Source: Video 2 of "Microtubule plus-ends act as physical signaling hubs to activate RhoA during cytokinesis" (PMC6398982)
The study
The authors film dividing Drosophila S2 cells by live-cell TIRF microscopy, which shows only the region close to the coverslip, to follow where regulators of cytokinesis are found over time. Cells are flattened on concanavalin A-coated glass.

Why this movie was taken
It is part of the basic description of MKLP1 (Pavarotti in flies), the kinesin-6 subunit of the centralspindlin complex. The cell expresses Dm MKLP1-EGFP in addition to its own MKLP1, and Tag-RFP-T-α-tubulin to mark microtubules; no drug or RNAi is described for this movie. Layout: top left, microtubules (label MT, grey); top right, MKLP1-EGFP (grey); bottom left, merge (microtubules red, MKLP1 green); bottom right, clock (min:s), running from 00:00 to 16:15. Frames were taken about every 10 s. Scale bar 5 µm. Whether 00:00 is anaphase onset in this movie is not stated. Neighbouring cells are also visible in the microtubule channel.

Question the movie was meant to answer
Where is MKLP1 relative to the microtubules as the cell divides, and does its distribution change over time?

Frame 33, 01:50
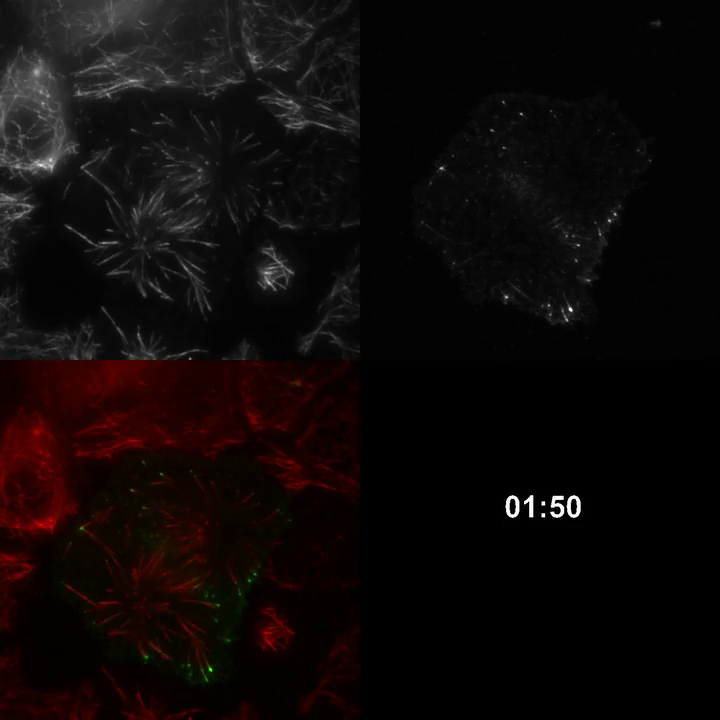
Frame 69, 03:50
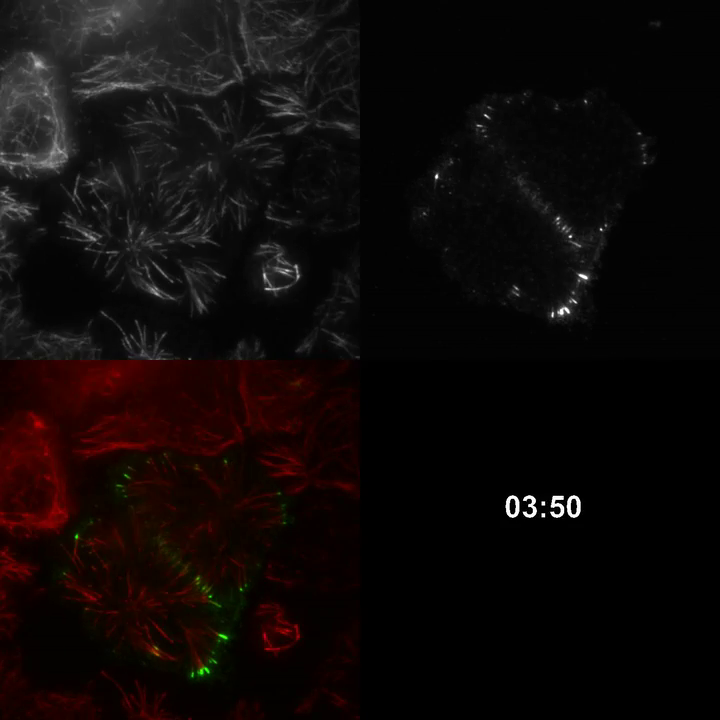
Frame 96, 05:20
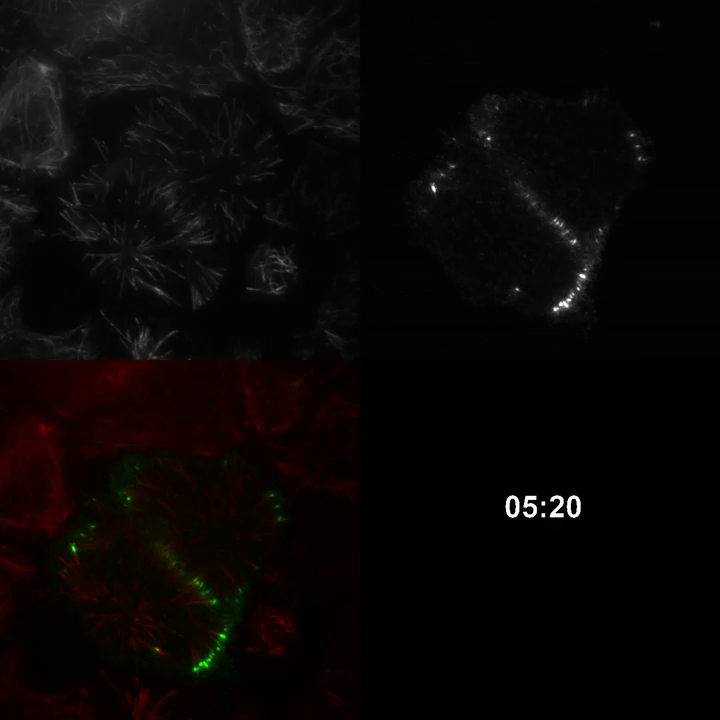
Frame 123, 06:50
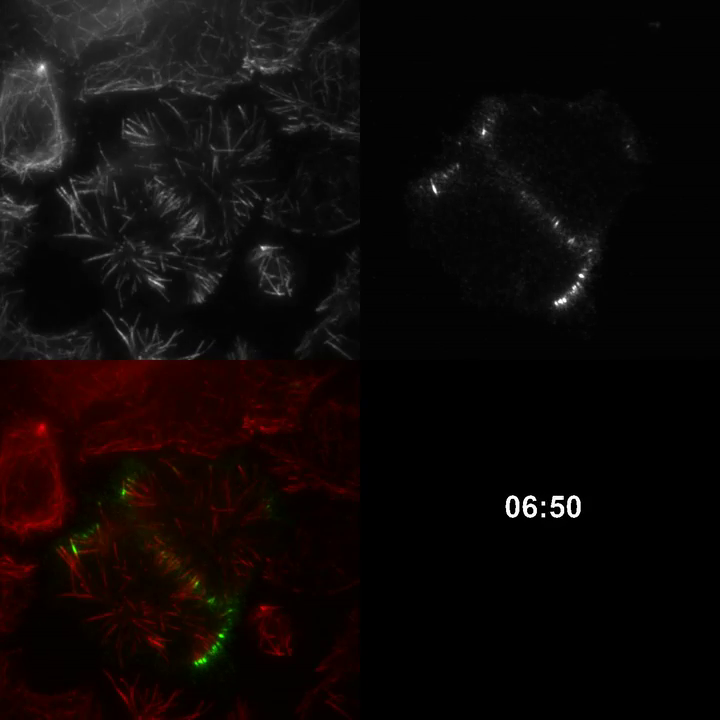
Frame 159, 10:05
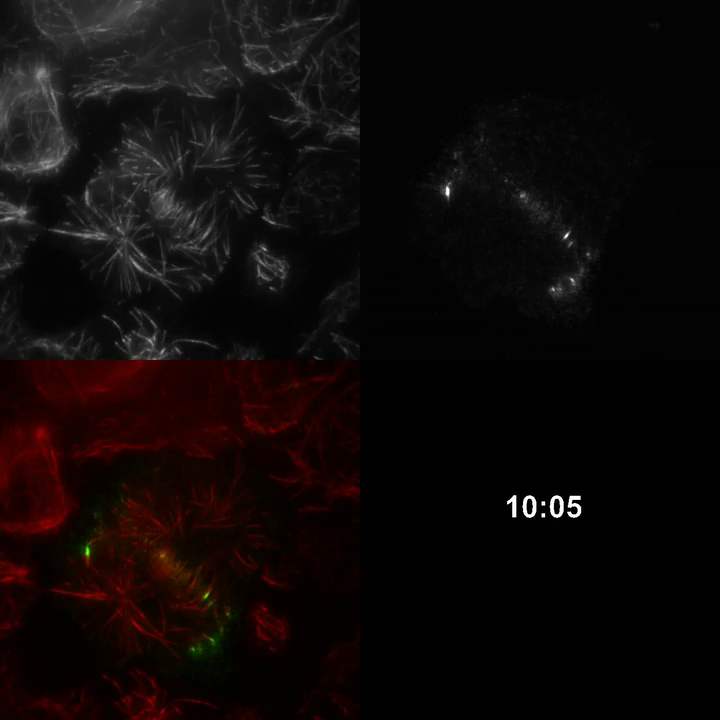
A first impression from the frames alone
One tip cluster keeps its MKLP1 at nearly the same cortical spot for about 12 min while nearly all other caps are lost. Seen: a bright cap is present on this flank by 01:50 and clear by 03:50. It stays within about a micrometre until 08:10, while its fibres change and neighbouring tips come and go. After the 08:20-09:45 pause, a bright streak sits almost at the same place, then drifts slowly inward and is still present at 16:15. Meanwhile about ten arc dashes at the other flank, the polar caps and the second aster's spot are lost. Known: single dynamic microtubule ends usually turn over much faster than this. Inference: a few tips may capture the cortex, stabilise their microtubules and keep recruiting centralspindlin in a winner-take-all way, so early founder tips could set where the final equatorial sites lie. Identity across the pause is unproven, and different tips could reload one fixed cortical site.

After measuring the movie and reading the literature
Long-lived MKLP1 spot is probably a known bundle
In one dividing cell, a bright spot of the division protein MKLP1 lasts about 14 minutes at one end of the equator, but it changes from a dot into a bar and moves inward, most likely as a small microtubule bundle of a kind the authors describe from this same movie.

During cytokinesis in fly S2 cells, MKLP1 first caps nearly all astral microtubule tips and then remains mainly near the equator. The first reader saw one cap that seemed to keep its place for 12 minutes and suggested that founder tips win MKLP1 from their neighbours. Whether tips compete, which way the fibres point and whether the same microtubules stay cannot be tested in this movie.

The persistence is real, for one focus in one cell. A bright spot on the first aster's flank is linked at 10 s steps from about 02:20 to 08:20. After an 85 s gap a streak 0.8 um away continues to 16:15. Identity across the gap is likely, not proven. The bright cap at 01:50 is a different focus, 2.3 um away. The object stays within about a micrometre only from 03:10 to 08:10, then travels 2.9 um inward.

It also changes form. Between 03:40 and 05:00 a capped fibre meets fibres from the east and the dot becomes a bar. Median length rises from 0.53 to 1.87 um, though not steadily and with saturated pixels. Tubulin late in the movie has two lobes, but a weaker second lobe was there before the bar formed, so that measure alone is not decisive. Nor is the focus alone: 5 of 46 early foci, or 2 of 39 at a stricter threshold, survive to 08:00 or later. A single exponential predicts 0.1-0.6 survivors to 600 s, so lifetime alone says little.

The source paper covers this. Tip centralspindlin lasts more than 10 min on equatorial microtubules. Citing this movie, it describes 'midzone satellites': equatorial astral microtubules cross at the cortex, MKLP1 bundles them, and contraction moves them inward. Fig. 4A boxes two bundling events elsewhere in this cell; Fig. 1A shows this streak at 10:05. Fly centralspindlin bundles microtubules in vitro.

None of five other movies shows a 12-14 min focus. Video 13 keeps flank foci for roughly 5-6 minutes. They are lost on Aurora B inhibition and not seen after EB1 depletion. Videos 3 and 4 were not judgeable.

I read the focus as a midzone satellite (0.78), with a retained one-sided equatorial tip bundle next (0.12). Both are in the paper. Winner-take-all is not supported; the fading elsewhere is the patterning the authors report, with its cause left open.

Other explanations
1. A retained equatorial tip or parallel bundle from the first aster only, 0.12. For: a strong southern fibre throughout; Fig. 1A puts the 10:05 view of this streak under post-patterning equatorial tips, which the paper says last >10 min. Against: fibres meet it from the east at 04:20-06:50. Also already reported.
2. A fixed cortical site reloaded by unrelated tips, 0.05. For: fibres change and there is an 85 s gap. Against: continuous on each side of the gap, bar-shaped and moving.
3. Reader's winner-take-all capture by founder tips, 0.03. For: begins as one tip and brightens while others fade. Against: 2-5 foci survive, not one, and it does not stay at one spot. Competition was not tested.
4. Chance or artefact, 0.02. Expected survivors to 600 s under one exponential: 0.57 of 46 or 0.11 of 39 (means 132 and 99 s), so one survivor is not excluded by lifetime alone. Debris is unlikely: it arises on a microtubule, changes shape and moves. Tubulin display brightness flickers, so only within-window ratios were used.

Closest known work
Nearest, opened: PMC6398982, the source: same movie, the >10 min equatorial lifetime, bundling and inward movement. Left as new: only a track of this one flank focus, no new biology. PMC4838857, opened in passages: purified fly centralspindlin and Pav alone bundle microtubules; it discusses centralspindlin at astral overlaps; differs in being in vitro and fixed cells. Vale et al. 2009: not opened and not found in searches; the source cites it for loss from polar tips and for bundling. PMC4029619: abstract only; peripheral microtubules at the equatorial cortex of fly spermatocytes; the abstract gives no MKLP1 lifetime.

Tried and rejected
Two first detection runs returned no spots because the filter was wrongly applied across time; redone per frame, they found the visible foci. One image-reading import failed. Linking at 4 px splits the focus; 6 px keeps it longer but can make false joins, so lifetimes are approximate. A drift check on a neighbouring cell gave up to 7.5 px along y late, perhaps that cell changing shape; not corrected. The late motion is mainly along x, where that check gave 0.5 px or less. My first submission gave 0.9 to the satellite reading and left out that the two-lobed tubulin profile precedes the bar; both are corrected. A wrong paper opened by a guessed id was ignored.

